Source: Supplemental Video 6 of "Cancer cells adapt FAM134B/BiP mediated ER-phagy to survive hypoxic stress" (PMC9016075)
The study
The authors use MCF-7 human breast cancer cells to ask how cancer cells deal with endoplasmic reticulum (ER) stress under low oxygen, and whether autophagy is involved. Hypoxia is produced either with 1% oxygen or chemically with cobalt chloride (CoCl2, 500 µM).

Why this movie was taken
It belongs to the live imaging of the ER and autophagosomes in chemically hypoxic cells. Cells were transiently transfected with mCherry-ER-3 (red, calreticulin-KDEL, marks the ER) and GFP-WIPI-1 (green, used as an autophagosome marker), treated the next day and imaged on a Leica SP8 confocal or Leica THUNDER microscope. Single panel, two-colour overlay. The methods give one image every 20 min over 24 h; this file has 26 frames, and there is no printed clock or scale bar. The text cites Videos 5 and 6 together for CoCl2-treated cells; the file has no label, so whether this one is the treated cell or an untreated comparison is not certain.

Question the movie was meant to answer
How do the ER signal and the WIPI-1 signal behave over time, and what is their spatial relation to each other?

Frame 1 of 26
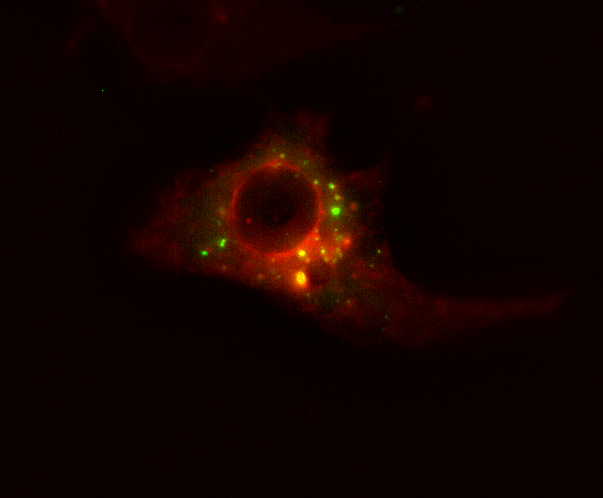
The ER of this MCF-7 cell is a continuous membrane network that includes the nuclear envelope, and it folds secretory and membrane proteins. mCherry-ER-3, held in its lumen by KDEL retrieval, outlines the nuclear rim, is densest in the cytoplasm along one side of the nucleus, and thins out into the long, drawn-out process. WIPI-1 is normally largely cytosolic. In other work it binds PI3P on ER-associated membranes where autophagosomes form, so puncta mark sites of assembly more than finished, degrading autophagosomes. Low oxygen, or CoCl2, which stabilises HIF, can disturb ER folding, and the cell may respond by eating parts of its ER (ER-phagy). The experiment asks whether WIPI-1 structures gather on the ER and what becomes of it.

Autophagic structures are already present: dozens of WIPI-1 puncta sit around the nucleus above a faint cytosolic pool. Some carry WIPI-1 alone, while those in the dense juxtanuclear ER, including one large body beside a round, ER-poor vacuole-like space, carry both markers. These could be ER being enclosed, or just overlap in depth; overexpression could also make aggregates. A few mCherry-only spots might be ER material in lysosomes, where GFP is quenched. The cell is spread, with an intact nuclear outline, so it looks viable; one frame cannot show flux or a treatment effect.

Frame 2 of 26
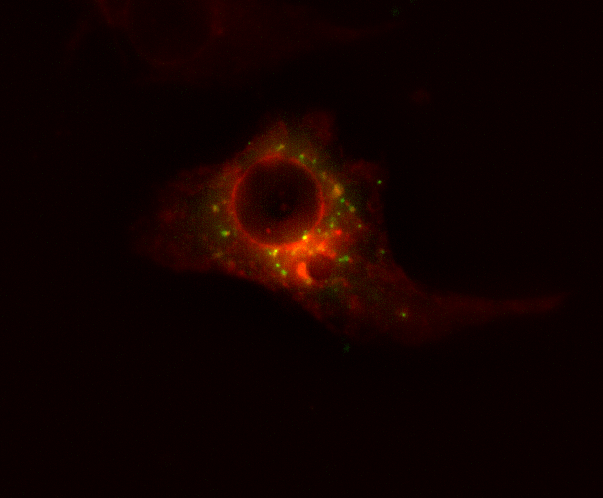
The cell is turning over its WIPI-1 sites while the ER network keeps its layout. The strongest WIPI-1-only puncta, beside the nucleus and in the cytoplasm on its opposite side, are gone or much weaker. Smaller puncta now ring the nucleus, and one lies near the base of the long process. WIPI-1 binds PI3P reversibly, and in other work such sites last only minutes, so these are probably mostly new assemblies rather than the same ones moved.

The large two-marker body beside the vacuole has lost most of its WIPI-1 signal but remains a dense mCherry crescent against the vacuole's edge. WIPI-1 may have come off as PI3P was removed, leaving concentrated ER material. Acid quenching of GFP, or a punctum that had merely overlapped a dense ER patch, would look similar. The sharper vacuole outline suggests a small focus shift, which could also hide puncta. Delivery of ER to lysosomes is not shown.

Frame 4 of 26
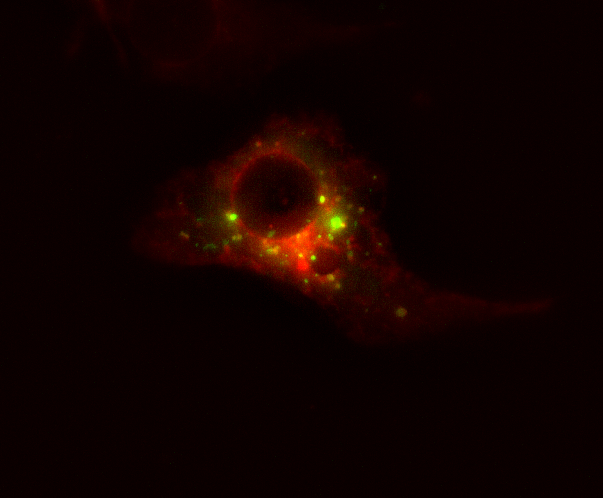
The cell is now concentrating WIPI-1 into a few large bodies while small sites keep turning over. One body appeared in the preceding frame at the edge of the dense juxtanuclear ER and is still there, slightly larger, with an mCherry-bearing spot against its side. Another strong body now abuts the nuclear envelope on the opposite side. Lasting across frames, the first outlives a typical minutes-long WIPI-1 site, so it may be a cluster of assembly sites, a stalled one, or an aggregate of overexpressed protein. Large WIPI-1 structures are not abnormal in themselves: in rapamycin-treated U2OS cells, about a third of puncta-positive cells carried them (PMC3543385).

The isolated punctum at the base of the process is probably one structure followed throughout. It already held mCherry when it was a small WIPI-1 dot; its WIPI-1 then rose about threefold and fell by half as it broadened into a disc, while its mCherry barely changed. WIPI-1 therefore seems to have been recruited to, and to be leaving, a spot that already contained ER material, which would fit capture of an ER fragment; a lysosome already holding mCherry or a focus change could look similar. The mCherry crescent at the vacuole has become more compact without regaining WIPI-1. The ER network and nuclear envelope remain intact, so any ER removal is local.

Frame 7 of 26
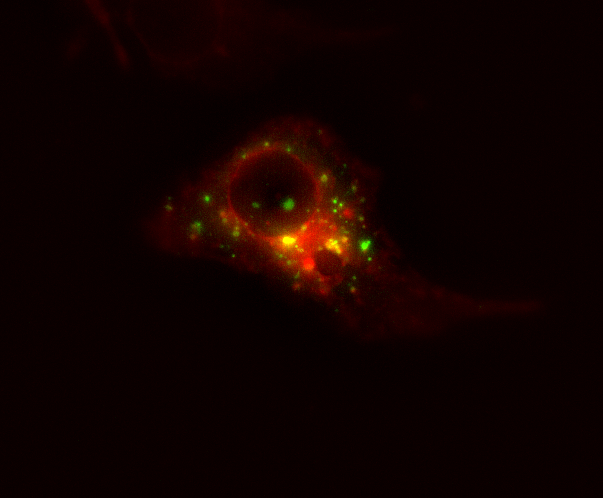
The cell is breaking up one large WIPI-1 body while building others on the dense juxtanuclear ER. The body at that ER's edge first opened into a lobed, partly hollow cluster, then gave way to many small puncta in the same cytoplasm. That argues against a solid, inert aggregate and favours a cluster of assembly sites or WIPI-1-coated vesicles, though its pieces cannot be tracked.

Two sites carrying both markers, one against the nuclear envelope and one at the vacuole's edge, grew over successive frames. WIPI-1 is probably collecting where ER is densest, which would suit ER-phagy, but overlap in depth remains possible. The compact mCherry body by the vacuole persists, and another mCherry-only spot now lies near the vanished cluster; either could be ER cargo.

A few WIPI-1 spots have appeared within the nuclear outline, and one has enlarged. They carry no mCherry above the local haze and are in focus together with the nuclear rim, so they may lie in the nucleus, in an indentation, or in thin cytoplasm over it; one optical plane cannot tell. At the process base, the mCherry patch and its remaining WIPI-1 came to lie side by side, then both left view together, leaving their fate unresolved.

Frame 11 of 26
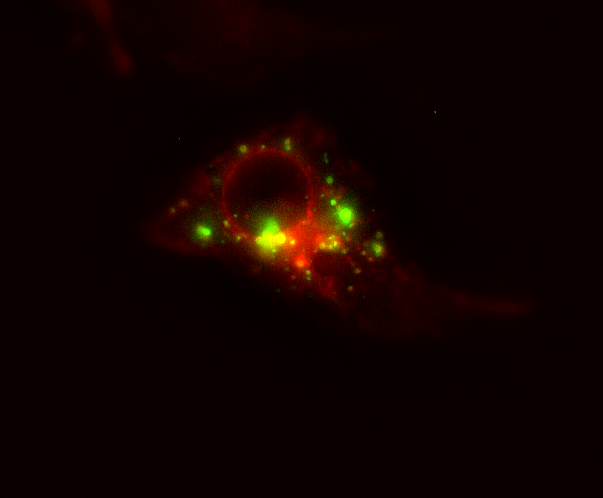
The cell is gathering WIPI-1 into a few large perinuclear bodies, the largest against its densest ER. The spot within the nuclear outline swelled into a smooth, evenly filled disc, reached the nuclear rim facing that ER, and developed a bright WIPI-1 arc there. It then elongated across the rim and became a lobed, intense body carrying both markers. This continuity favours cytoplasm overlying or indenting the nucleus, though a nuclear inclusion is not excluded. The arc could be WIPI-1 on a curved membrane beside the ER, while the filled disc looks more like a protein-rich condensate or aggregate than a single autophagosome.

The earlier two-marker site at the envelope vanished before this body arrived, so its growth was transient. Two WIPI-1 bodies flanking the nucleus also enlarged, probably by clustering or slower WIPI-1 release. Defocus may exaggerate their haloes. The dense ER and compact mCherry body persist, so extensive ER loss is not evident.

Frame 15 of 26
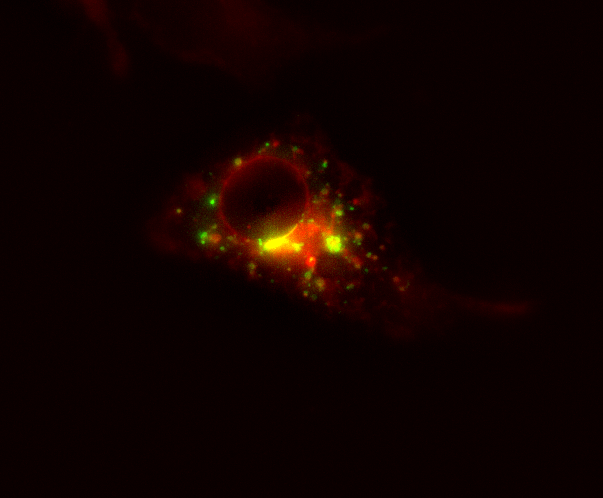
The cell is packing its main WIPI-1 body against the nuclear envelope while dispersing those on either flank. The lobe that overlapped the nucleus retracted as the body became wedge-shaped, then flattened into a two-marker plate with a thin tail following the nuclear rim. Its final position outside the nucleus favours a cytoplasmic origin. This remodelling suggests clustered membranes or a deformable condensate rather than one autophagosome; WIPI-1 on perinuclear ER is possible, but signal this intense makes true co-localisation hard to judge.

The flanking bodies opened into lobed clusters and shrank. On the flank away from the process, a compact mCherry core outlasted the WIPI-1 around it and grew no weaker, so WIPI-1 is leaving a body that keeps its ER marker. Meanwhile, small two-marker puncta at the vacuole's edge gathered stepwise into a compact body, so clustering and dispersal run together within hours. Small puncta, about half of them with both markers, reach toward the process. They fit ER fragments being captured, though degradation is unproven. The vacuole keeps its place and its ER-poor interior beside the growing body, and the nuclear rim and dense ER persist.

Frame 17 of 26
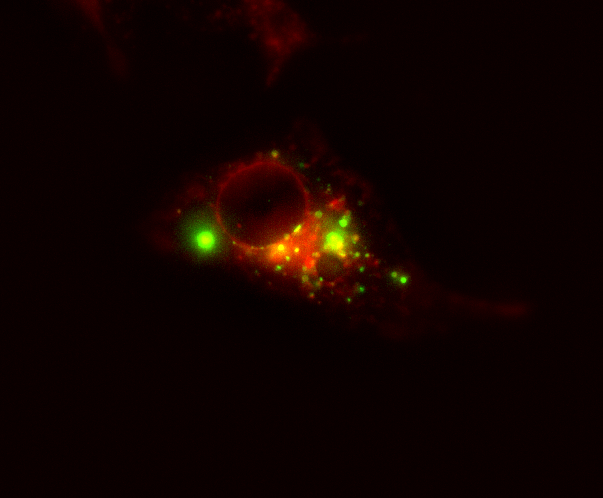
The cell is redistributing WIPI-1 away from its densest ER. The two-marker plate against the nuclear envelope broke up within one frame, leaving small puncta on that ER and along the nuclear rim. In the same step, WIPI-1 on the flank jumped about three- to fourfold, forming a large round body where only a small lobed cluster had been. The plate and its surroundings lost about as much WIPI-1 as the flank gained, so the plate may have released protein that was recaptured there; direct transfer is not seen. The new body formed on the compact mCherry core that had outlasted the earlier cluster, so WIPI-1 probably returned to the same ER-bearing site; out-of-focus glow exaggerates its size. The dense ER remains after the plate's loss, and the diffuse cytosolic WIPI-1 seen at the start has faded to background while total WIPI-1 in the cell has not fallen, so most detectable protein now sits in bodies.

The body beside the vacuole enlarged, and a bright pair of puncta appeared near the process base.

A neighbouring cell that expresses the ER marker, with no detectable WIPI-1, collapsed in the same interval. Its smooth ER signal broke into puncta throughout its cytoplasm within one frame, then it shrank and pulled away from its former outline. This is probably cell death; its cause is unknown, and the WIPI-1-expressing cell stays spread with an intact nuclear rim.

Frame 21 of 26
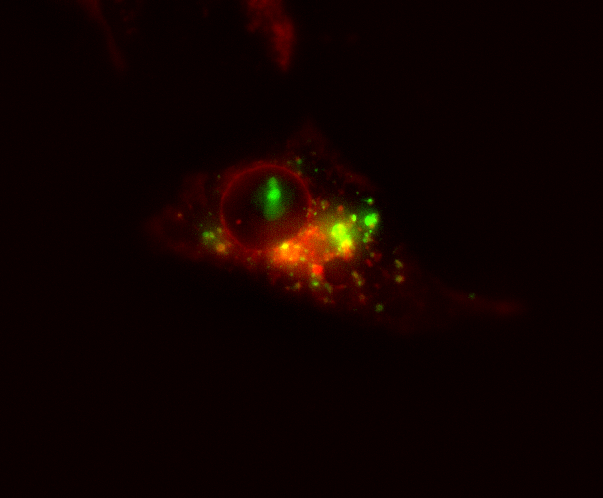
The cell is again shifting WIPI-1 between bodies: the one on the nuclear flank shrinks stepwise to a small cluster of mCherry-bearing remnants, while a tiny spot within the nuclear outline grows steadily into an elongated, lobed body. WIPI-1 beside the vacuole rises as well. With the cytosolic haze gone and total WIPI-1 roughly steady, the opposite timing suggests the bodies draw on a shared pool, but transfer is not seen. The growing body shows no obvious mCherry and began well inside a sharp nuclear rim, so a nuclear inclusion or an indentation is possible, as is cytoplasm overlying the nucleus. Its gradual, ER-poor growth looks more like a condensate than ER capture.

On the dense ER, a two-marker body formed within one frame, then dwindled to small puncta. The body near the vacuole acquired a rounded WIPI-1 lobe beside a two-marker part, and another WIPI-1 body enlarged farther out. The pair near the process base lost WIPI-1 and became more mixed, fitting WIPI-1 release from possible ER cargo. The mCherry-only body and dense ER persist, so the cell shows no wholesale ER clearance. The collapsed neighbour shrank further at first and then stopped changing, a compact mCherry remnant with detached fragments, as expected of a dead cell.

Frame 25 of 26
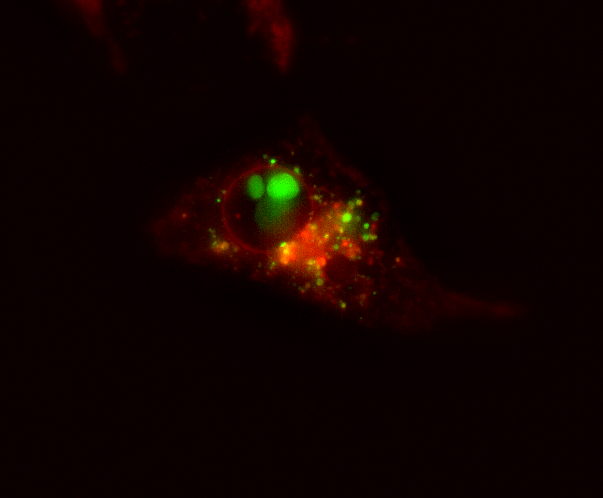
The cell is concentrating WIPI-1 in smooth, mCherry-poor bodies within the nuclear outline while its cytoplasmic bodies disperse. WIPI-1 within that outline rose sharply over two frames and then levelled off, while the signal on the vacuole side fell by more than a third, consistent with a shared pool. The elongated body became two-lobed; its lobe nearer the dense ER brightened first, then dimmed and blurred as the opposite lobe rounded into the brightest structure in the cell. A tiny separate spot grew steadily into an oval disc beside it. Appearance at a point followed by smooth growth suggests a condensate or protein inclusion, perhaps favoured by overexpression, rather than autophagosomes capturing ER. The nuclear rim stays round, which makes a nuclear location plausible, but bodies above or below the nucleus are not excluded. Material may pass between lobes, or they may shift in depth.

Meanwhile, the large bodies near the vacuole split into smaller puncta, many WIPI-1-rich and some with both markers. The dense ER and mCherry-only body beside the vacuole remain, so this redistribution does not amount to visible bulk ER removal.

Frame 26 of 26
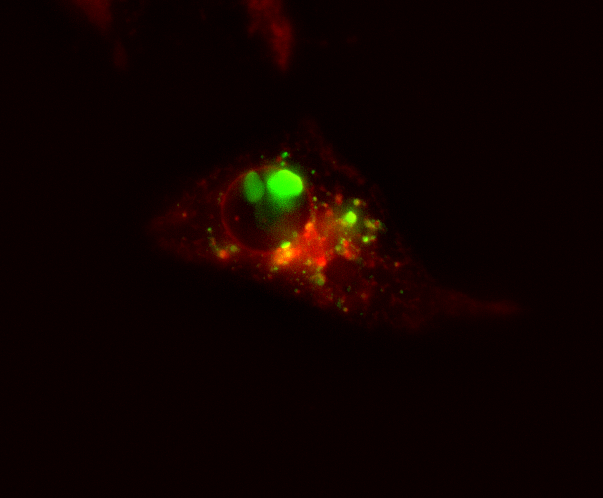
The cell is still drawing WIPI-1 into the two mCherry-poor bodies within the nuclear outline. The brightest intensified and now has a flattened, angular edge close to the nuclear rim, while its blurred partner faded further. WIPI-1 probably moved between lobes, though a depth shift could contribute. The neighbouring oval disc lengthened toward the rim. The angular edge suggests a body firmer than a liquid droplet or pressed against the envelope, but signal saturation may sharpen it. Continued growth without obvious ER cargo still favours a condensate or inclusion.

In the cytoplasm, small WIPI-1 puncta rearranged again, while one compact body beyond the dense ER enlarged and the WIPI-1 cap where that ER meets the envelope persisted. The flank cluster became more mCherry-rich, which fits ER cargo outlasting WIPI-1. The dense ER looks somewhat patchier, but its core and the mCherry-only body by the vacuole remain. Thus WIPI-1 repeatedly meets ER in this cell without lasting, uniform overlap, and neither ER degradation nor a CoCl2 effect is established.

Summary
The ER runs from the nuclear envelope into the cell's long process, and WIPI-1 moves between a cytosolic pool and local bodies; in other work it marks PI3P membranes where autophagosomes form. Times assume 20 min per frame (26 frames then span 8 h 20 min; if they span 24 h, all are about threefold longer).

At the start, the cell carried dozens of perinuclear WIPI-1 puncta above a cytosolic haze. By frame 4 (1 h) it held several large bodies, and by frame 7 (2 h) one had scattered into puncta. WIPI-1 then accumulated against the envelope beside the densest ER, forming a two-marker plate at frame 15 (4 h 40 min) that broke up in the next frame as a round body formed on the nuclear flank. By frame 17 (5 h 20 min) the cytosolic haze had faded to background, although total WIPI-1 had not fallen. From frame 18 (5 h 40 min) to the end, mCherry-poor WIPI-1 bodies grew within the nuclear outline, and from frame 21 the larger cytoplasmic ones shrank or split. The nuclear rim and dense juxtanuclear ER persisted; the cell stayed spread, though its ER-marked area shrank by nearly a fifth. A neighbour expressing only the ER marker fragmented its ER at frame 16 (5 h) and collapsed, probably dying.

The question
The movie answers this partly. WIPI-1 is dynamic: it forms puncta, gathers into large bodies, disperses and gathers elsewhere, as the cytosolic pool is used up. The ER keeps its overall layout, with a persistent dense juxtanuclear region. The two signals meet repeatedly but locally: about half of the small puncta carry both, and overlap is strongest in the envelope plate (frame 15). They also separate: WIPI-1-only puncta are present at frame 1, and the largest late bodies contain little mCherry (frames 21–26). Some mCherry spots stay while WIPI-1 comes and goes: at the process base (frames 2–4) and on the nuclear flank (frames 12–20). This fits ER capture but does not show degradation. Overlap in depth and saturated signal limit co-localisation. In Video 5 the WIPI-1-expressing cells keep mostly diffuse WIPI-1 with small puncta, so these large late bodies are not universal; but neither file states its treatment, and one cell cannot show a CoCl2 effect.

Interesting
1. Smooth WIPI-1 bodies grow within the nuclear outline from a point (frames 18–26); the brightest ends angular and about two-fifths of the nuclear diameter wide. They may be nuclear condensates or inclusions, perhaps caused by overexpression. I am confident of the growth, moderately of the location. Z-stacks with a lamin marker, photobleaching recovery and endogenously tagged WIPI-1 would test this.

2. WIPI-1 bodies grow as others shrink: the flank gained about as much as the plate and its surroundings lost (frames 15–16), and the nuclear-outline bodies grew as the vacuole-side ones faded (frames 21–25). With the cytosolic haze gone, this suggests a shared, limited pool. Confidence is moderate, because saturation and depth shifts blur the sums. Photoconvertible WIPI-1, faster volumetric imaging, and a VPS34 inhibitor or PI3P-binding mutant would show whether material transfers and which bodies need PI3P.

3. The mCherry signal falls by about a quarter, steadily, and mCherry spots become more conspicuous, while juxtanuclear ER stays dense. The steady fall looks like bleaching, but ER fragmentation or lysosomal delivery could add to it; confidence is low. A membrane ER marker, LAMP1, a tandem ER-phagy reporter and bafilomycin, with untreated controls, would separate these.

4. The neighbour's ER broke into puncta within one frame, before it shrank (frames 16–18), in the same step as the plate's loss. The collapse is clear; death is probable and its cause unknown. A membrane-integrity dye and caspase reporter, with untreated controls, would show how it died.

